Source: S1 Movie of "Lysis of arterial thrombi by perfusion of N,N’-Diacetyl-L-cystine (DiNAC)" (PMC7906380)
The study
The authors perfuse lightly heparinised pig whole blood through a glass capillary with a narrowed section (stenosis) coated with fibrillar collagen, to form platelet-rich white thrombi at arterial shear rates. They then perfuse candidate clot-dissolving agents and compare their effect on the thrombus.

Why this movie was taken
It shows the test of one agent, N-acetylcysteine (NAC). Blood is first driven by a syringe pump (initial wall shear rate in the stenosis 3,500 per second) until upstream pressure has risen by 30 mmHg; then NAC in PBS is perfused at 1 ml/min for an hour. NAC was tested at 2 and 20 mM; which one is shown is not stated. Single view from above through a dissecting microscope, with no fluorescent marker. Images were captured at 5 per second; the movie's playback speed is not stated and the end frames shown have no clock. No scale bar; tube inner diameter is 1.5 mm outside the stenosis, narrowed by 60 to 80%.

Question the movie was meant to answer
How does material in the stenosis change during blood perfusion, and does it change during the NAC perfusion that follows?

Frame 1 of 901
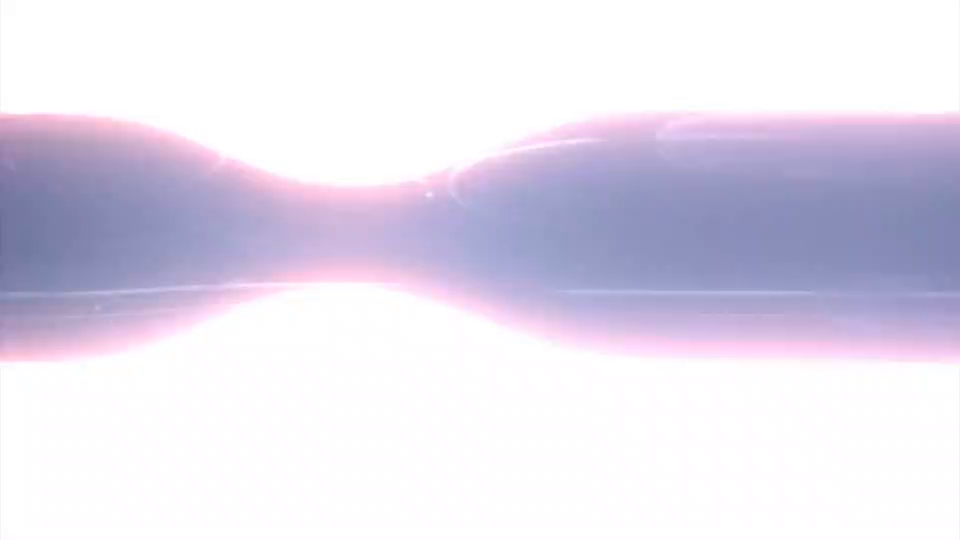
The system is a model of a narrowed artery in which flowing pig blood meets collagen, as it would at a ruptured plaque. From other work, plasma von Willebrand factor (VWF) sticks to collagen and is stretched by high shear, exposing sites that catch fast-moving platelets through GPIb. Captured platelets activate, release more VWF and cross-link through integrin αIIbβ3, building a white thrombus that contains few red cells. Light heparin restrains thrombin, so fibrin should contribute less than in a slow-flow red clot. Because the throat has the highest shear, growth is expected there, raising upstream pressure. NAC can reduce the disulfide bonds that link VWF into long multimers; the experiment asks whether that loosens an already formed thrombus.

At this moment the lumen holds a fairly uniform, light-absorbing fluid, probably whole blood with haemoglobin supplying the contrast. The throat is about 40% of the full tube width, matching the mild end of the stated narrowing, and it looks paler probably because light crosses a thinner blood layer. No distinct deposit breaks the smooth wall contour, so the stenosis appears open, at or near the start of perfusion. Single platelets and a thin first layer on collagen could not be resolved here, and one still cannot show flow.

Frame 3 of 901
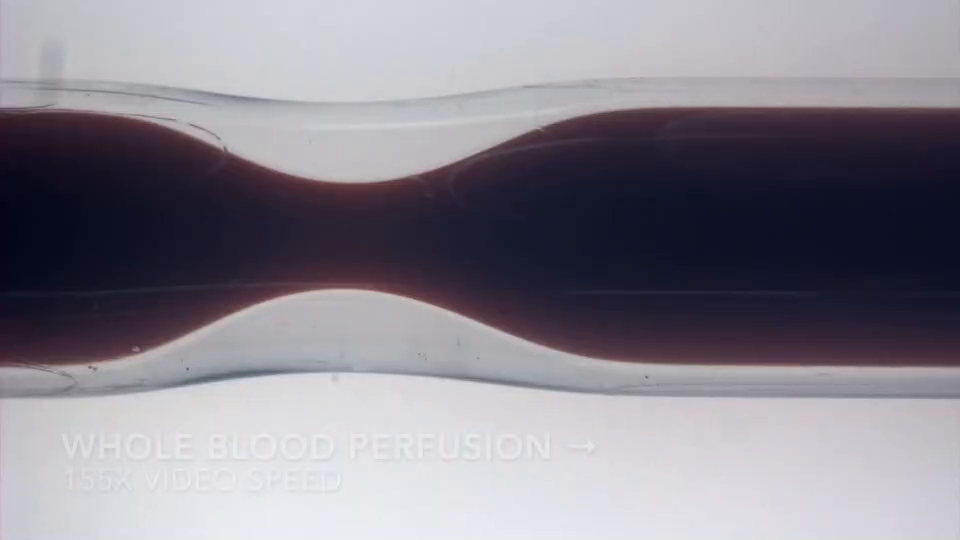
Whole blood now fills the tube, as the caption confirms, and is driven from the wider inlet through the stenosis toward the outlet. No thrombus is visible yet: the lumen meets the glass along a smooth line on both sides of the throat, which is still about 40% of the full tube width. The large darkening is a change of exposure or a fade-in, not a change in the blood. With contrast restored, densely packed red cells block most light at full depth and transmit more at the throat and edges, supporting the earlier path-length explanation.

In other flow studies, red cells crowd the tube's centre and push platelets toward the wall, where VWF on collagen can catch them. That capture has probably begun, but a first platelet layer would be hidden here. The caption gives 155-fold acceleration, so only seconds of real time probably separate these frames, too little for visible growth.

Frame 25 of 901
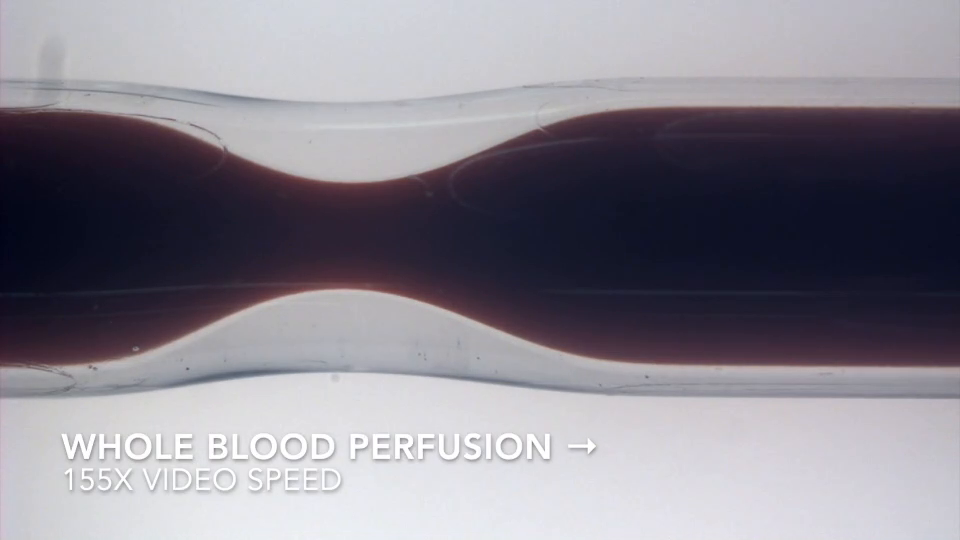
The stenosis still shows no visible thrombus: blood meets the glass along the same smooth contour, the throat keeps its width, and its paler rim varies no more than between neighbouring frames. If playback is near 30 frames per second, 155-fold acceleration makes this interval nearly two minutes of blood flow, so the lack of bulk growth now means more than it did before.

This fits the lag phase known from other high-shear collagen experiments, in which VWF and the first platelets coat the surface before platelets pile up rapidly on one another. That priming is probably under way here. With the 1.5 mm bore as a ruler, one pixel covers roughly 6 µm, so a platelet monolayer a few micrometres thick would be invisible, especially against opaque red cells. The frames therefore rule out a large wall deposit in profile, but they cannot distinguish early adhesion from bare collagen.

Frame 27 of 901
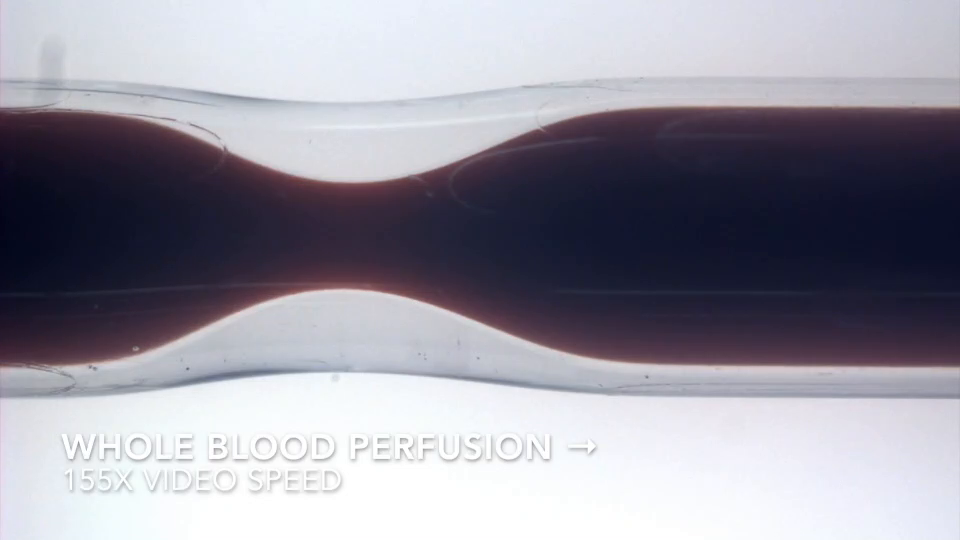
The stenosis remains open with no visible thrombus: the blood keeps its smooth outline along both walls of the throat, and the lumen there is no narrower. The slight brightening also affects the empty background, so it reflects illumination rather than red cells thinning out or a pale platelet mass forming.

At an assumed 30 frames per second, this interval is only about ten seconds of flow. The stated shear rate and the throat's apparent width of about 0.6 mm imply, for simple tube flow, roughly 5 ml/min. Close to a millilitre of blood, probably carrying a few hundred million platelets, would then have passed. Platelet supply is therefore unlikely to limit growth yet. The slow step is more probably capture: VWF has to coat the collagen and the first platelets have to adhere and activate, all below what this view can resolve.

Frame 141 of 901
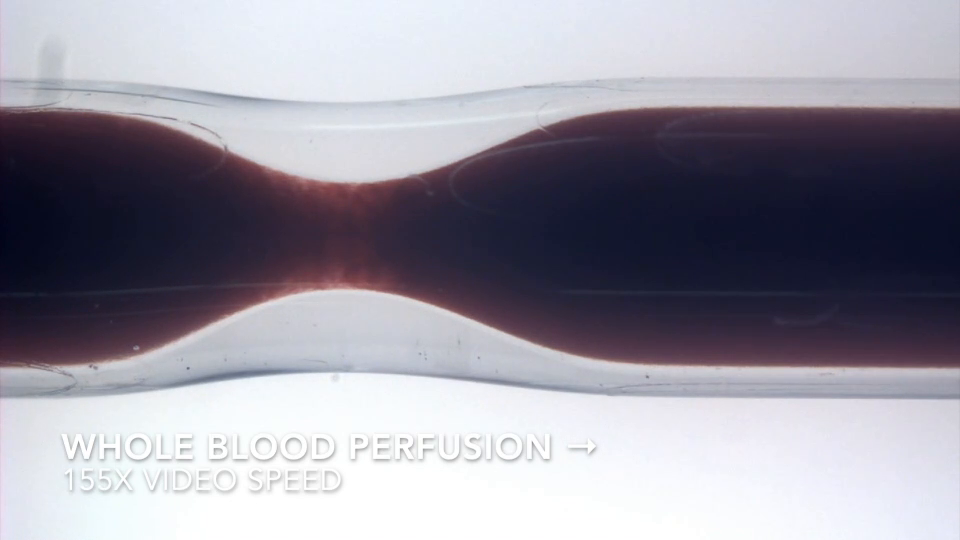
Platelets are now probably building a thrombus on the collagen at the throat. Pale, mottled patches begin to strengthen along both walls about three minutes into the interval, become clear midway, then roughen and spread inward. They lie at the narrowest part and on its upstream slope, and a paler band across the throat strengthens in step with them, suggesting deposits on the near and far walls too. The wider tube stays opaque, so brighter light or fewer red cells in the blood would not explain it. A platelet mass displacing red cells would, with blood above and below still tinting the light.

At 30 frames per second this is about ten minutes of flow. The quiet start followed by visible growth fits a lag and then rapid accumulation, known from other high-shear work [PMC6863762], with VWF-mediated capture of platelets onto platelets favoured by high shear.

My earlier use of the smooth outline and constant throat width was misleading: that outline is the glass, and deposits replace blood inside it. How much channel remains open is not visible.

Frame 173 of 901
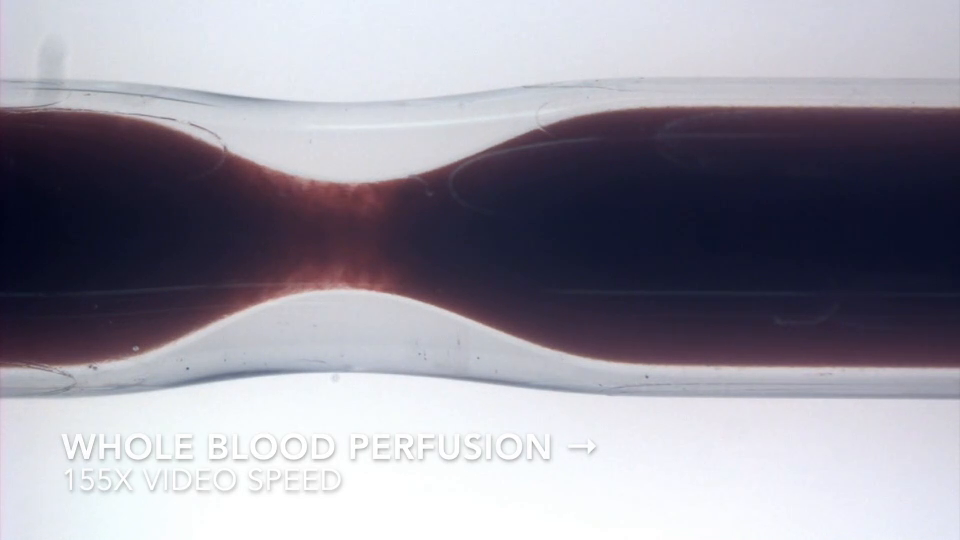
The thrombus keeps growing where it began. Over nearly three minutes of flow at the assumed frame rate, the pale patches along both walls of the throat steadily brighten, merge and reach further inward, and the band between them pales too. Red cells are probably being excluded from more of the light path as platelets stack on platelets. The patches persist and strengthen, unlike passing cells, and no large piece visibly breaks away.

Growth still favours the throat and its upstream slope, while the downstream expansion stays dark. This fits shear-dependent VWF capture, although uneven collagen coating could also contribute. Because a syringe pump drives the blood, flow should stay nearly constant as the channel narrows, so shear at the thrombus surface probably rises. That would stretch more VWF and favour further capture, but it would also increase drag on the platelet bonds. The blood overlying the deposit still hides the width of the remaining channel.

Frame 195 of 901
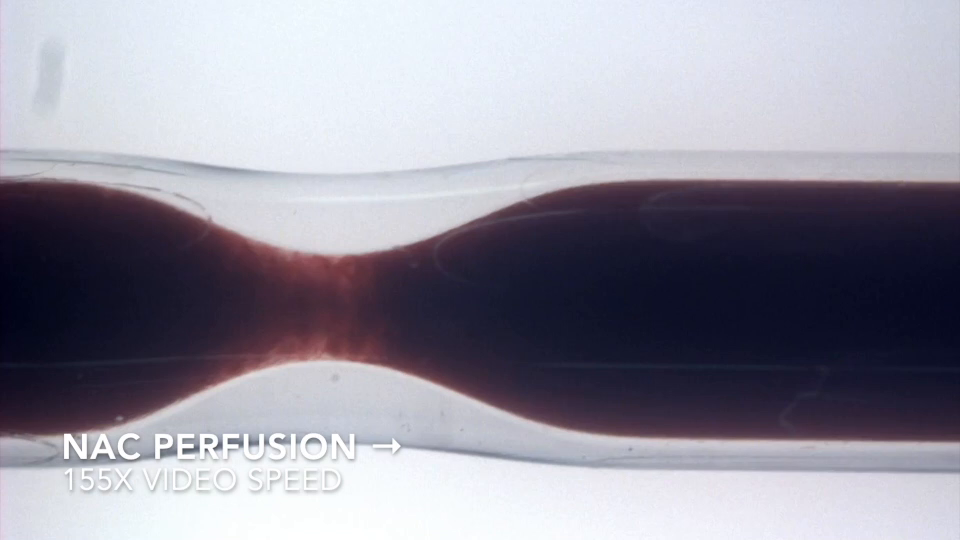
The thrombus has entered the treatment phase, but NAC has probably not yet reached it in quantity. The caption now reads NAC perfusion, yet opaque red cells still fill the tube on both sides of the stenosis, whereas PBS would clear it. Residual blood must first be flushed out.

During the last blood flow the pale deposits changed little. They then moved with the glass when the chamber shifted, and the mottled patches still line both walls of the throat and its upstream slope. They are therefore attached platelet material that survived the switch, not a pattern in flowing blood.

If the protocol was followed, upstream pressure had risen by 30 mmHg, so the thrombus had probably narrowed the channel substantially. At 1 ml/min, against my rough 5 ml/min for blood, drag on the platelets should fall, and PBS will end the supply of fresh platelets and VWF. Later loss could thus reflect NAC or simple washing. The cut leaves the elapsed time unknown.

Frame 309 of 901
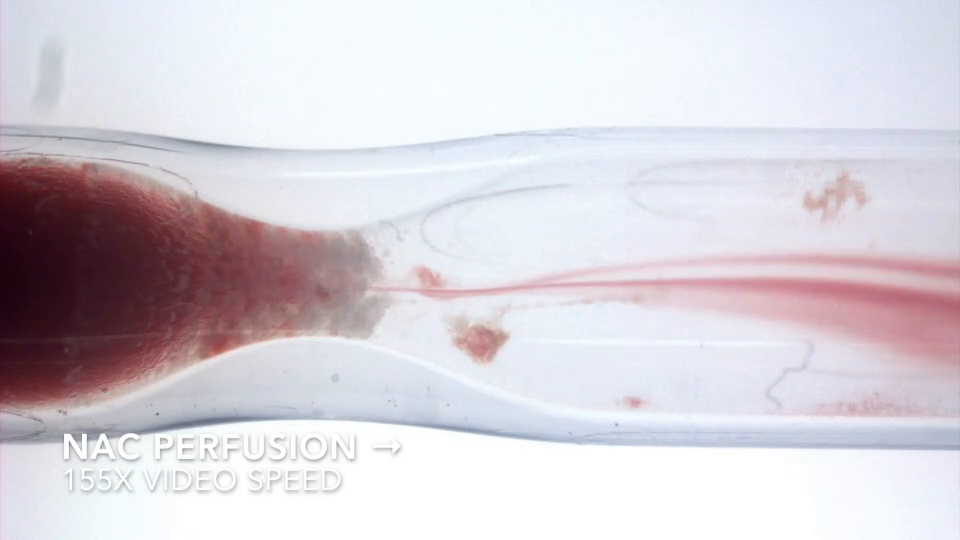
NAC in PBS has washed most red cells from the downstream tube, exposing a thrombus that still spans the throat. Its sharp downstream end turns grey and granular as red cells clear, as expected for a dense platelet mass, and holds its position, so this clearing is washout, not dissolution.

The broad red plume dwindles to thin streams leaving near the tube's centre, so at least one narrow channel remains open. Clear fluid surrounding them probably passes through or past the thrombus too. Upstream blood stays dense and textured after roughly ten minutes at the assumed frame rate; sustained flow of 1 ml/min should have flushed it. Flow is probably lower than planned, or red cells are settled or trapped behind the thrombus. My earlier prediction of lower drag is therefore uncertain, since shear inside a tight channel could remain high.

Small aggregates stick to the downstream wall, some shrinking or paling. They could be embolised fragments or local deposits. None of this isolates an effect of NAC.

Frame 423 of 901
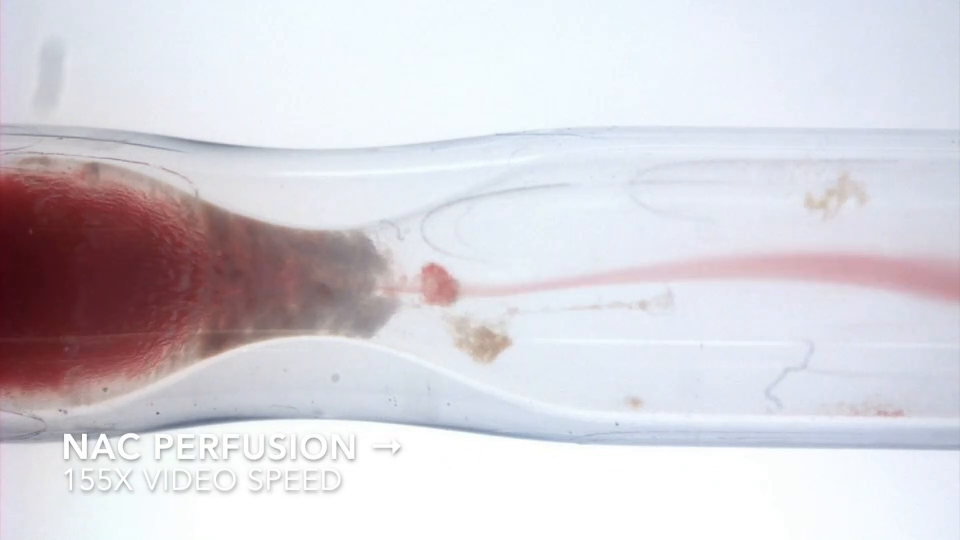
The thrombus stays lodged while its red tint fades. Over about ten minutes at the assumed frame rate, its core turns from red-tinged to grey-brown without becoming more transparent: it blocks as much light as before, only more evenly across the spectrum. Simple washout of red cells should have made it paler, so haemoglobin turning brown or tighter platelet packing probably contributes. Its mottling persists and no large piece detaches, which argues against dissolution. The downstream face even creeps outward by a few hundredths of a millimetre while mid-throat stays fixed, as a soft plug stretched by pressure or drag might. The downstream aggregates turn tan or pale while largely keeping their outlines.

Upstream, the dark mass lightens gradually while its wrinkled leading surface stays fixed. This favours the trapped or settled red-cell option: freely flowing blood would not keep that texture. Slow erosion or haemolysis there probably feeds the single stream still leaving the throat, which pales late in the interval.

Early on, a red cell-rich clump enlarges at the channel's exit, then persists with modest reshaping. It probably formed from material caught or pushed out there. NAC may be weakening VWF links invisibly, but the stenosis has not visibly reopened.

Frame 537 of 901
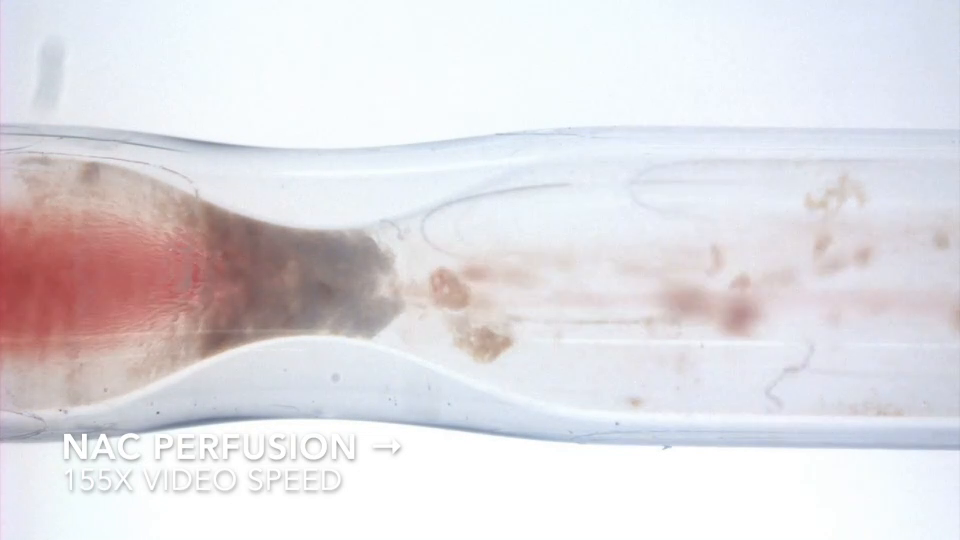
The thrombus has begun to shed material, although its body still spans the throat. Over these roughly ten minutes (assumed frame rate), red clumps stream from the exit within the first minute, brownish clumps pass about four minutes later, and a larger scatter appears at the very end. Each clears or changes within seconds, while between them the outgoing red stream pales and spreads. The clumps could be loosened deposit or red-cell aggregates pushed through the channel: their tint lies nearer blood and the tan exit clumps than the grey core.

Upstream, the red pool shrinks inward from the walls, exposing tan deposits, then briefly darkens. About half a minute before the end, a paler fluid front sweeps in from the inlet and pushes that blood forward, so a surge of flow immediately precedes the last shedding. The fine wrinkles follow the shrinking red edge, so they belong largely to the red-cell layer, while the coarse granular relief beside the throat stays put and is attached thrombus.

NAC may be reaching the thrombus and cutting VWF disulfides, but a surge alone could also free fragments. The downstream face has not retreated; it continues to creep slightly outward.

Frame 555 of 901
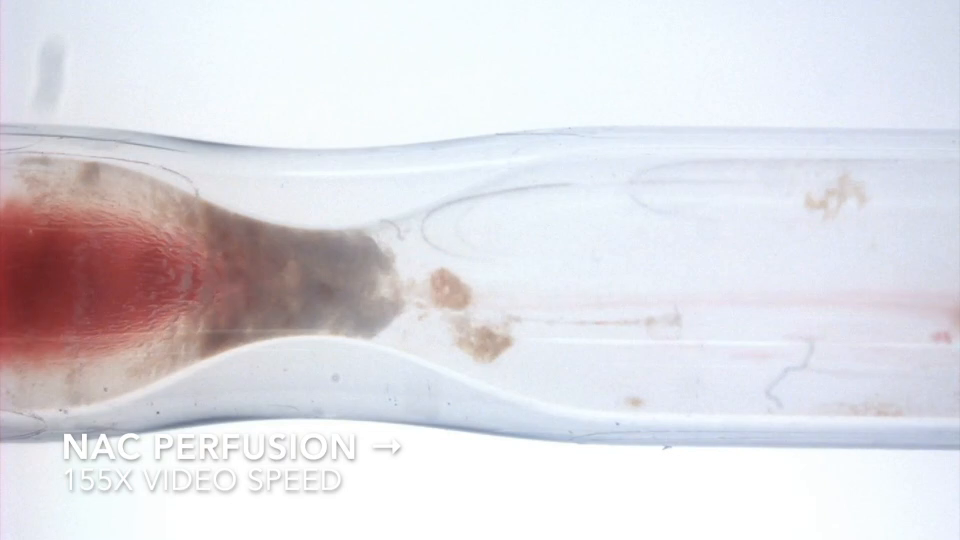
The thrombus is shedding in bursts rather than dissolving steadily, and its main body survives them. Over about a minute and a half (assumed frame rate), the outflow clears, brownish clumps and streaks leave the throat, it clears to one faint red stream, another burst follows, and it clears again. The throat's grey mass, its downstream edge and the two clumps at the exit barely change, so the fragments probably came from within or around the channel, or from material upstream.

Meanwhile the red pool upstream darkens again from the inlet side, between tan wall deposits that stay put. Residual or settled red cells are probably being carried in from the tubing.

Intermittent release would fit NAC cutting VWF links until drag tears pieces free, but pressure building and releasing behind a leaky plug could do the same. In the study's separate PBS movie only thin red streams, not clumps, leave the plug after the early washout, which leans toward some effect of NAC. With one vessel of each, and a plug shaped differently, it does not settle the cause.

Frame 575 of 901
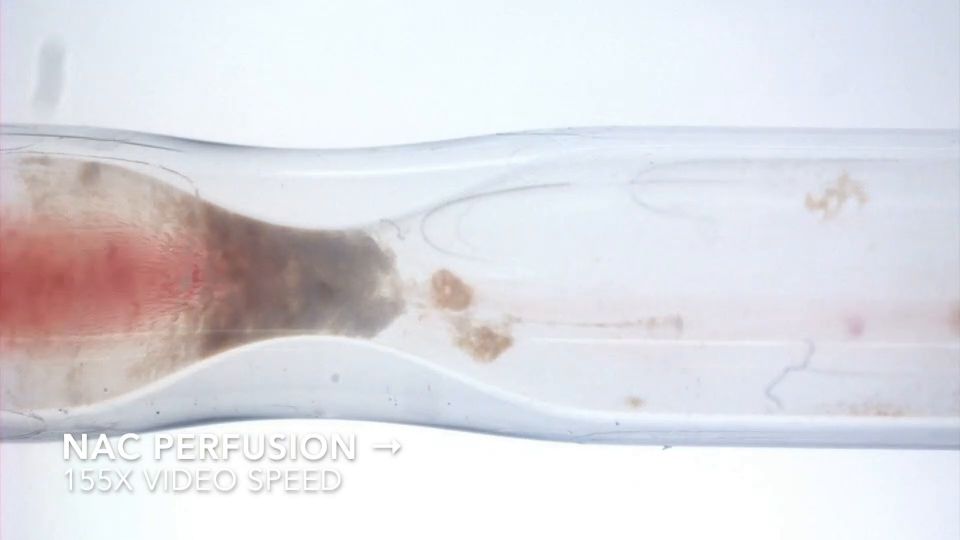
The thrombus holds while the red cells upstream of it thin out and one more burst of material leaves. Over roughly 100 seconds (assumed frame rate), the red pool pales, first at the inlet side and later near the throat, while the coarse granular relief and tan wall deposits keep their positions. Most of this change is red-cell clearance, not visible loss of platelet mass.

The remaining red forms a central band with paler margins. Seen from above, that would fit red cells settled along the floor of a round tube and slowly swept forward, though a central stream of residual blood could look similar. At 1 ml/min, the short visible inlet segment should exchange in about a second, so flow is well below that or red cells are still being supplied.

About 20 seconds before the end, a string of red-brown clumps passes the exit and is gone within seconds, continuing the intermittent shedding; otherwise only small clumps pass and the outflow fades to a faint trace. The throat's mottling, downstream edge and the two exit clumps survive the burst. Any weakening of VWF links by NAC has not opened the plug visibly.

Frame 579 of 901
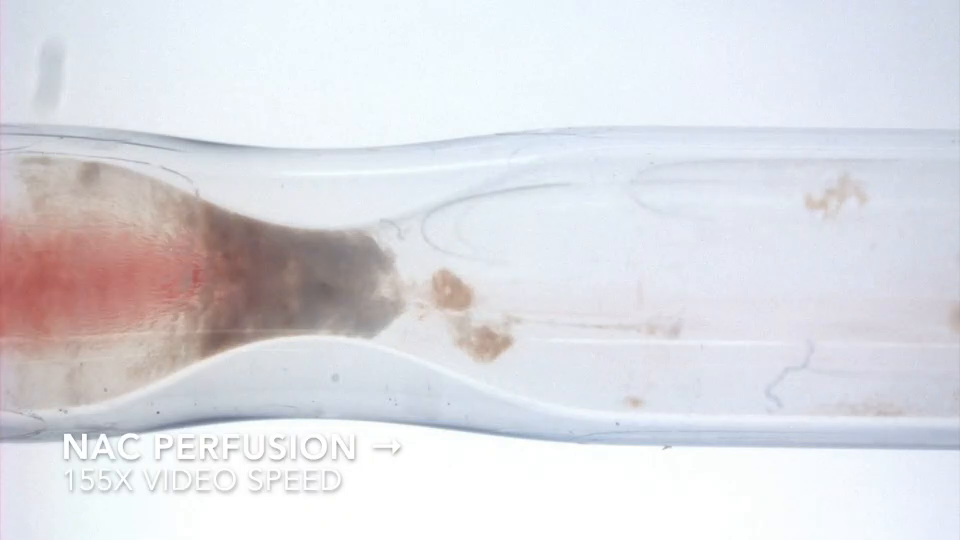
The thrombus is essentially unchanged over these roughly 20 seconds (assumed frame rate). Its mottling, sharp downstream edge, exit clumps and upstream wall deposits all keep their outlines. The brief dimming also affects the empty background, so it is not a change in the blood.

Some flow still gets through. A small pinkish spot downstream, probably a cluster of red cells or a fragment holding some, is gone within one frame, about five seconds, and the already faint outflow does not strengthen. Upstream, the red pool pales only slightly.

A thin strand trailing downstream from the exit clumps stays in place, although its far end loosens slightly. That suggests a tethered string of aggregated material aligned by the flow, perhaps held together by VWF or fibrin, rather than a passing streak.

Twenty seconds is too short to judge gradual disulfide cutting by NAC, but no burst of shedding or reopening occurs here.

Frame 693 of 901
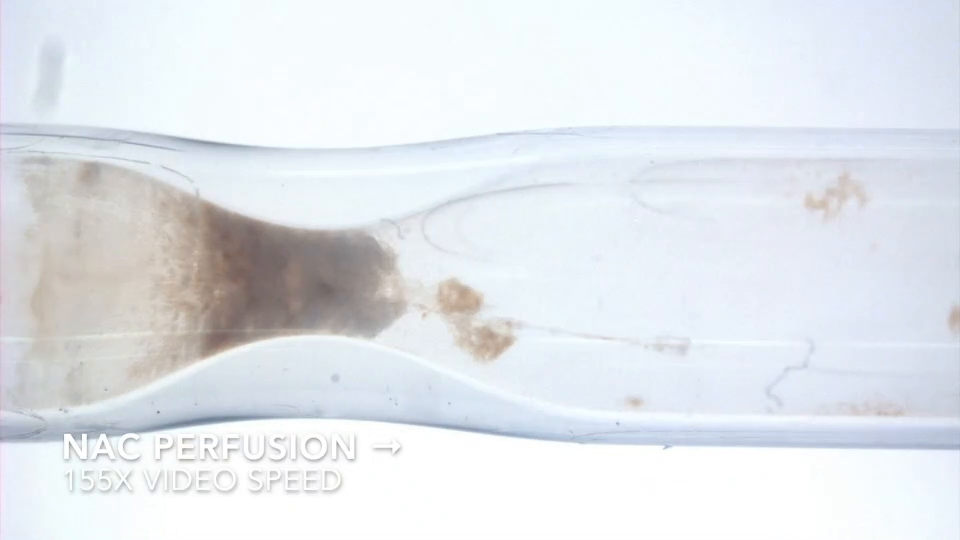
The thrombus loses nearly all the red cells upstream of it over roughly ten minutes (assumed frame rate), while its main body still blocks most of the throat. Dense red arcs cross the band at the start, then it breaks into patches that rearrange from moment to moment and fade almost completely by mid-interval. Such shifting patches suggest red cells still being carried in or swept along the floor rather than fixed parts of the deposit. Compact red clumps cross the plug in at least two brief bursts, with fainter streaks later, so fluid and cells still get through. The fine ripples vanish with the red cells, while the coarse granular front next to the throat persists as attached thrombus.

As the blood clears, the tan deposit is seen to end toward the inlet in an irregular margin. That margin scarcely moves, and its side parts could already be made out beside the red band. It therefore mainly marks how far the deposit, or the collagen beneath it, extends; peeling is not shown. The throat's downstream face creeps slightly outward and the exit clumps shift closer together. That could be slow stretching of a soft plug, which NAC might ease by cutting VWF links but drag alone could also produce. There is no retreat and no visible reopening.

